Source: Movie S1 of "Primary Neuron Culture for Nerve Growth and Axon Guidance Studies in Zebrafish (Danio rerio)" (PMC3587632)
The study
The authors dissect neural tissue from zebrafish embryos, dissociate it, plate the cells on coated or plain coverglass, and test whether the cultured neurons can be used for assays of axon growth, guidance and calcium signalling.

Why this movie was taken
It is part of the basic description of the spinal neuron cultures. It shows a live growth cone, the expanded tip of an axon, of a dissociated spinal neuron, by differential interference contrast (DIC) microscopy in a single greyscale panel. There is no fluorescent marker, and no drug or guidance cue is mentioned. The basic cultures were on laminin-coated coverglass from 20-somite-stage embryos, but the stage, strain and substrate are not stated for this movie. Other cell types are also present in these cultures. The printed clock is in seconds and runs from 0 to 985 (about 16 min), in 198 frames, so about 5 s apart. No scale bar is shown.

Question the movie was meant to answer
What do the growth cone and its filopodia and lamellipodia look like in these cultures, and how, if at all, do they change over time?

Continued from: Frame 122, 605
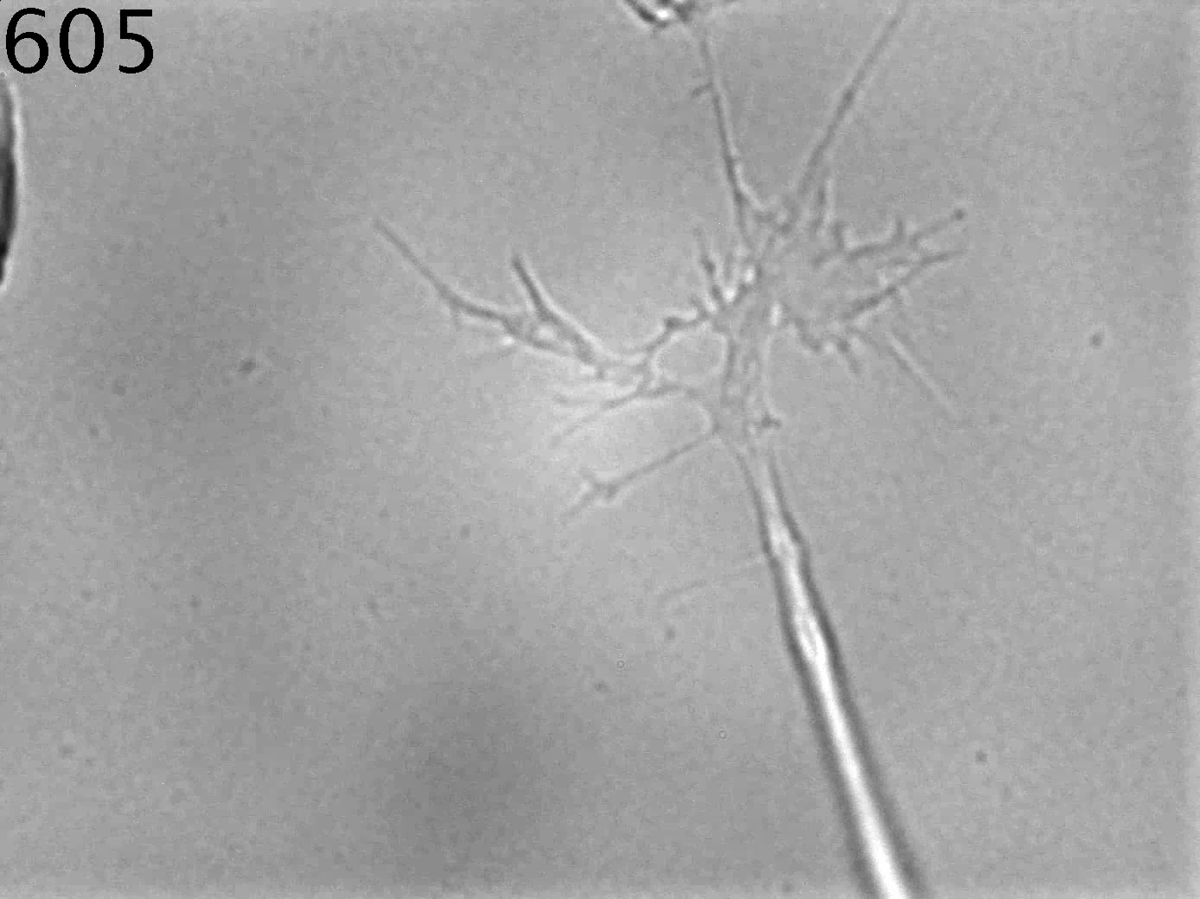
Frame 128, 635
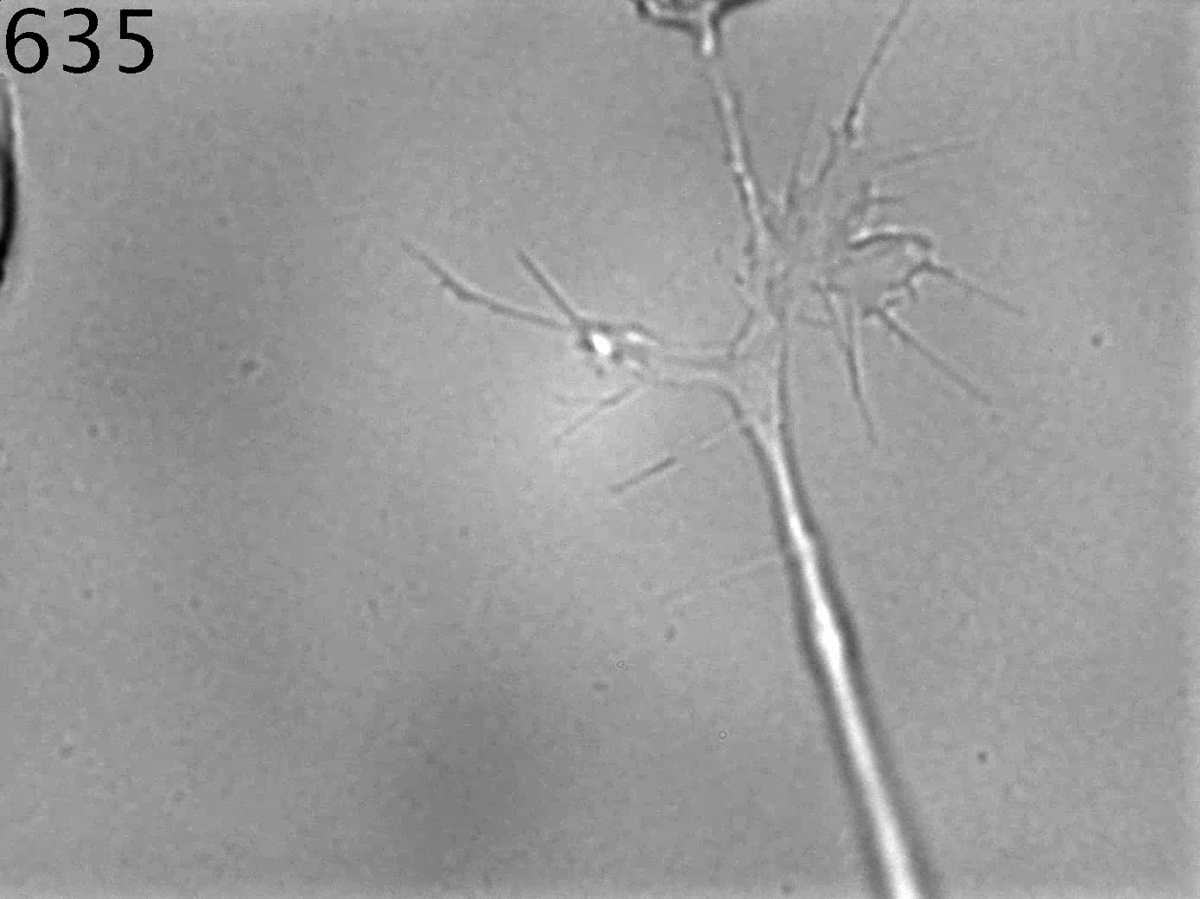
The growth cone is dismantling its old arm and reworking the forward lobe, while its link to the object ahead grows stouter. From about 620 the arm's granular part compacts into a refractile lump at the prong base, probably folded membrane and cytoplasm gathered as the veil withdraws. Its distal part thins and its tip draws inward, so the retreat seen at 605 was not just refocusing. The loop at its base fills, leaving a smooth, Y-shaped junction.

In the forward lobe, veil creeps along the forward process. On the outer side it breaks into spikes with a thick, looped edge, probably a ruffle; a rearward filopodium is long by 620, then shortens slightly.

The forward strand thickens steadily and gains a swelling at the object's end, which comes further into view. Cytoplasm may be entering from either side, and the object now looks more like a living neurite or cell. The forked rear filopodium folds into a short rod with a faint base, while the axon keeps swinging sideways, consistent with forward-lobe pull.

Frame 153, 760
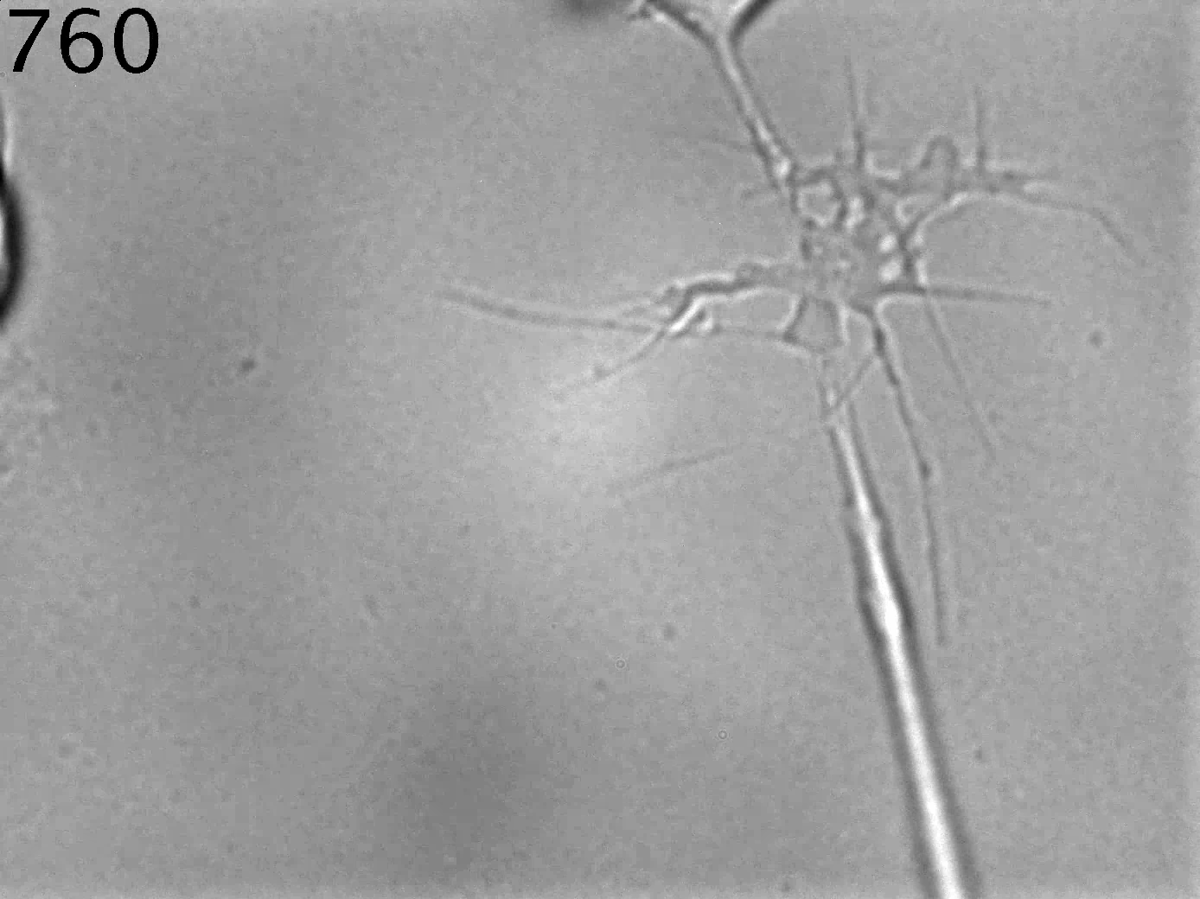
The growth cone is giving up its old arm and shifting exploration to the outer side of the forward lobe. The arm's refractile lump becomes a loop as it draws toward the centre by 700. The thin distal segment temporarily appears disconnected but stays nearly in place, so adhesion probably holds it. A visible link returns by 740, while a new inward process from the forward lobe thickens and joins this region by 760. The arm is thus partly rebuilt from another base.

In the forward lobe, the stout process pulls back by 700, and veil reorganises into thick, net-like strands around gaps, probably as membrane ruffles and folds. One beaded filopodium extends rearward beside the axon, fastest between 700 and 740, then holds, consistent with tip actin assembly outpacing retrograde flow.

The link to the object ahead shortens and thickens as the cone draws nearer. The object stays nearly in place, so this mainly reflects cone displacement. The axon swings the same way and its neck thins to faint strands, perhaps stretched by the lobe's pull.

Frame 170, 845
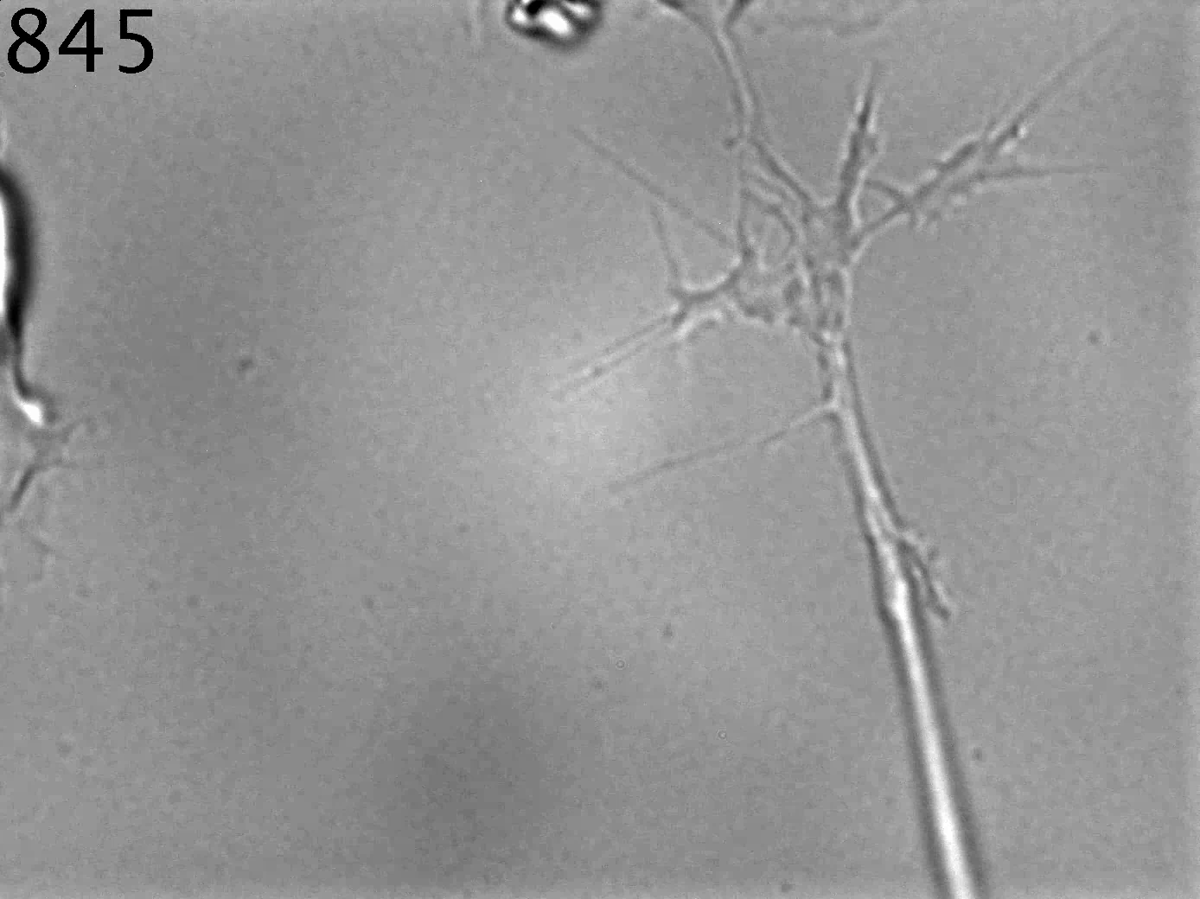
The growth cone splits its activity again, rebuilding the old arm's side while its outer lobe condenses into two arms. The old arm pulls in and crumples into refractile folds by about 800; veil then spreads between new filopodia, so actin-driven protrusion probably resumes there. The outer lobe's netted veil resolves by 800 into one stout spike and one forked arm, whose tip filopodium lengthens most after 830.

The beaded rearward filopodium's base leaves the cone around 800 and drops against the axon, while its distal end stays nearly put until it shrinks into a tuft. This fits a lost base attachment with a surviving tip adhesion. The link ahead becomes kinked, suggesting less tension.

The former rear-side filopodium, reduced to a rod by 635, still lies where it was, and a thin strand joins it to the axon, which is drawn to a small point there. The rod thus probably remains adherent, with its strand under tension.

Meanwhile, a large neighbouring cell at the field's edge, whose earlier smooth lamella had withdrawn from view by about 410, puts out a refractile knob and thin, ragged veil, probably a new protrusion, without reaching the cone.

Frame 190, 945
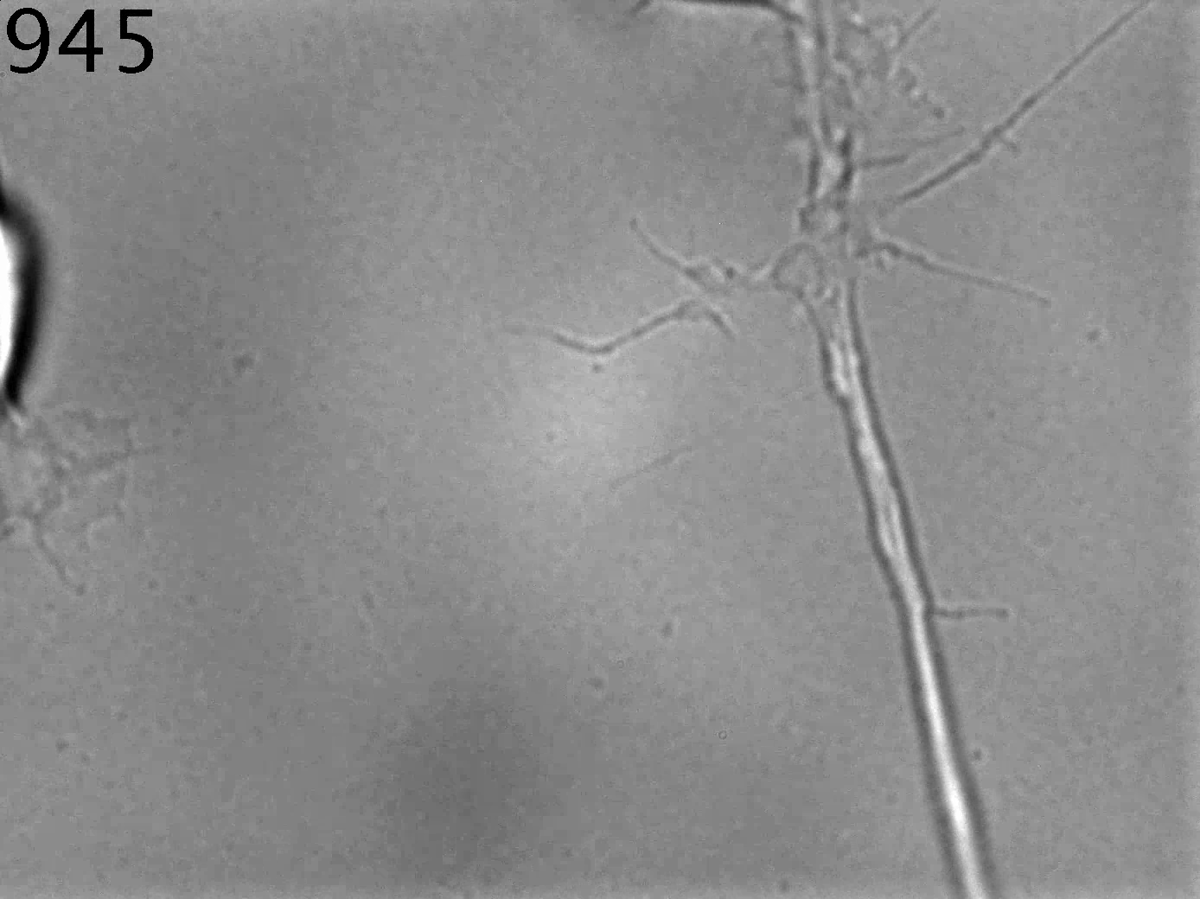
The growth cone recommits to its forward route, building a trunk along the link to the object ahead. The link straightens and shifts toward the stout spike; by 880–895 the spike bends alongside it and granular veil fills between them. The trunk now runs out of view with fine filopodia along it, probably from actin protrusion followed by cytoplasmic filling. Contact may favour this path, but no causal link is shown.

Behind it, the neck thickens and smooths into shaft up to the cone's centre, so its earlier thinning was temporary and consolidation has resumed. The outer arm narrows into one long filopodium, while the old arm's veil shrinks to kinked filaments; both look tenuously connected at their bases. The rear-side filopodium's rod stays put while its link to the axon keeps flickering, consistent with a thin strand near the detection limit. The tuft beside the axon resolves into a short lateral filopodium.

The neighbouring cell's knob flattens as its veil fans out between filopodia, as expected if stored membrane and cytoplasm feed the spreading.

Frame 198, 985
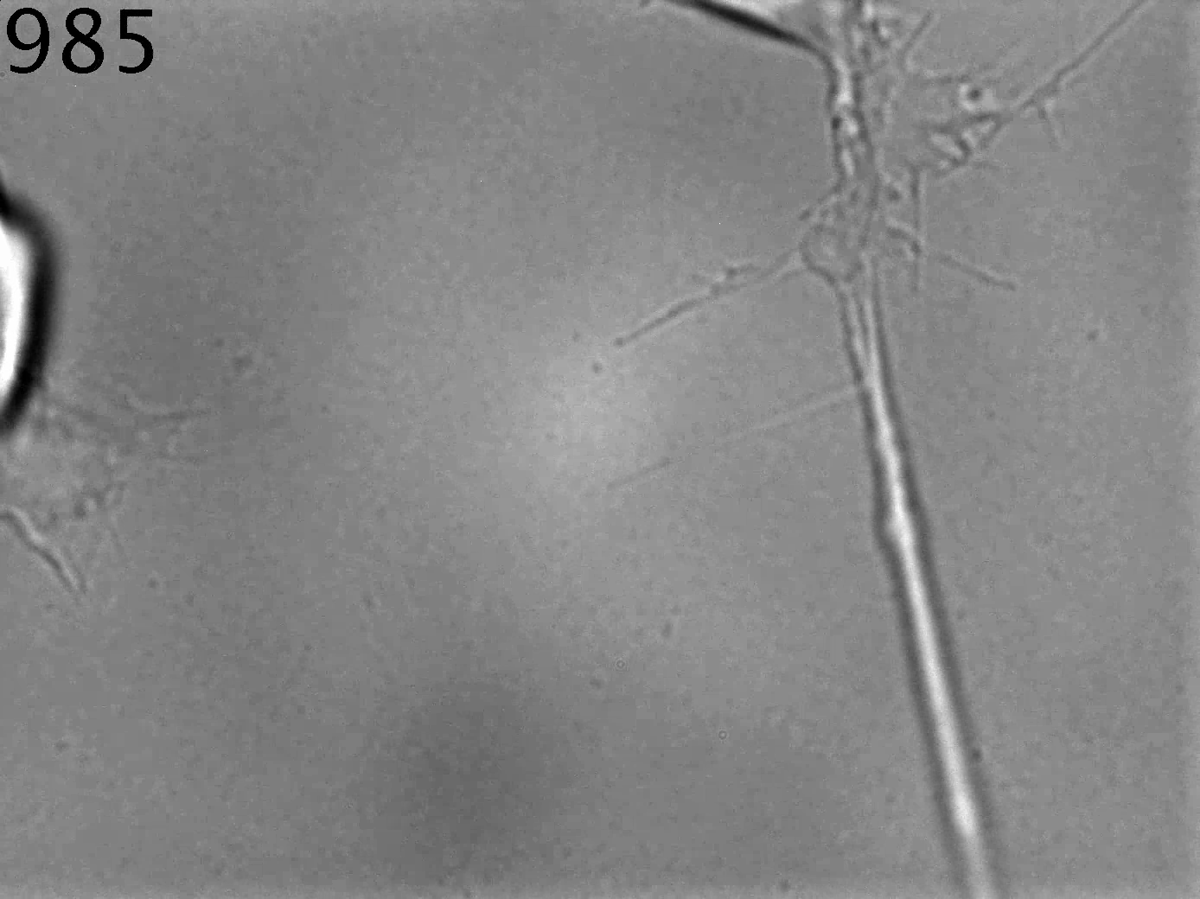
The growth cone ends the movie holding its forward trunk while veil refills its outer side and the axon behind tidies up. Several filopodia fan out along the outer arm by 950–960; from 970 veil and refractile folds fill their bases, probably as branched actin spreads between bundles. The lateral filopodium on the axon shrinks to a stub by 965 and is gone soon after, as expected if the shaft is losing protrusive activity.

The old arm's kinked filaments become one straight process joined to the centre by 960, which then shortens slowly. The axon and cone centre meanwhile swing away from it, so tension probably straightens it. The rear-side filopodium's rod is still in place, and its link to the axon is clearer, supporting a persistent thin strand.

A thick, dark-edged body ahead enters further and meets the trunk, so the trunk may be running along another cell. The separate neighbouring cell extends its veil until about 970, then filopodia project as the veil's edge partly folds back.

Across 16 minutes, the cone repeatedly rebuilt its protrusions within seconds, while the end of the smooth shaft moved forward by more than half the field's height, in intermittent steps.

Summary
A growth cone extends and steers its axon by balancing actin-driven protrusion at the edge, rearward pull and adhesion; DIC shows the shapes this produces, not the molecules. At clock 0 the cone is elongated, with a forked leading process and one very long flank filopodium. By 150 the distal leading branch has been lost, mostly within 5 s after 120, while filopodia and veil repeatedly replace one another nearer the centre. From about 150 to 285 the rear of the cone narrows into axon-like shaft, without clear frontal advance. Two lobes then compete until a forward lobe fills between 430 and 525, the first clear advance. A forward filopodium apparently reaches another object by 505. From 605 to 800 the old arm mostly retracts, with partial rebuilding. By 880–945 granular veil fills along the forward link, forming a trunk that persists at 985, with new shaft behind it.

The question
The movie answers the question clearly for shape and dynamics, and only partly for growth. The growth cone has straight, kinked and branched filopodia, thin lamellipodial veils between them, and a granular centre continuous with a smooth axon (0, 150, 525, 605). Filopodia extend, pivot, bend and retract over seconds to minutes; veils fill gaps, ruffle, fold and break back into spikes (135–150, 560–635, 945–985). Some probes, however, hold for minutes. Net advance is intermittent but substantial: over the movie the end of the smooth shaft moves forward by more than half the field's height and the cone's centre by about a third. Missing scale, focus shifts and departures from the field prevent reliable absolute rates. One cone cannot show what is typical.

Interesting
1. The whole visible axon sweeps sideways by nearly five shaft widths while substrate specks stay almost fixed. It starts at about 255, pauses from 365 to 430, and is fastest from 430 to 660. The movement is certain; the cause is not. Traction by the active lobe on a weakly attached shaft is likely, but the sweep starts before the forward lobe forms, so that lobe cannot explain all of it, and the unseen cell body may also move. Traction-force imaging, a wider field or laser severing of the lobe could separate these.

2. Filopodia seem to hold the substrate at points along their shafts as well as at their tips. The leading branch shortens abruptly to its kink at 120–125, and the long flank filopodium withdraws to a fixed spot at 270–280; what is left of it shortens again at 470–485. A rear-side filopodium leaves a rod that stays put from about 635 to 985 while the axon moves away. Detachment under tension down to an inner adhesion is fairly likely; breakage or lifting out of focus remains possible for the leading branch. In other cells, adhesion proteins are found on filopodial shafts as well as tips (PMC6345628). Volumetric membrane imaging with an adhesion marker, or laser cutting of similar filopodia, would test it.

3. The late trunk forms along the link to the object ahead. Contact may stabilise that route, though the forward lobe formed first, so confidence is low. Placing cells or inert beads in front of cones, with microtubules labelled, would test this.

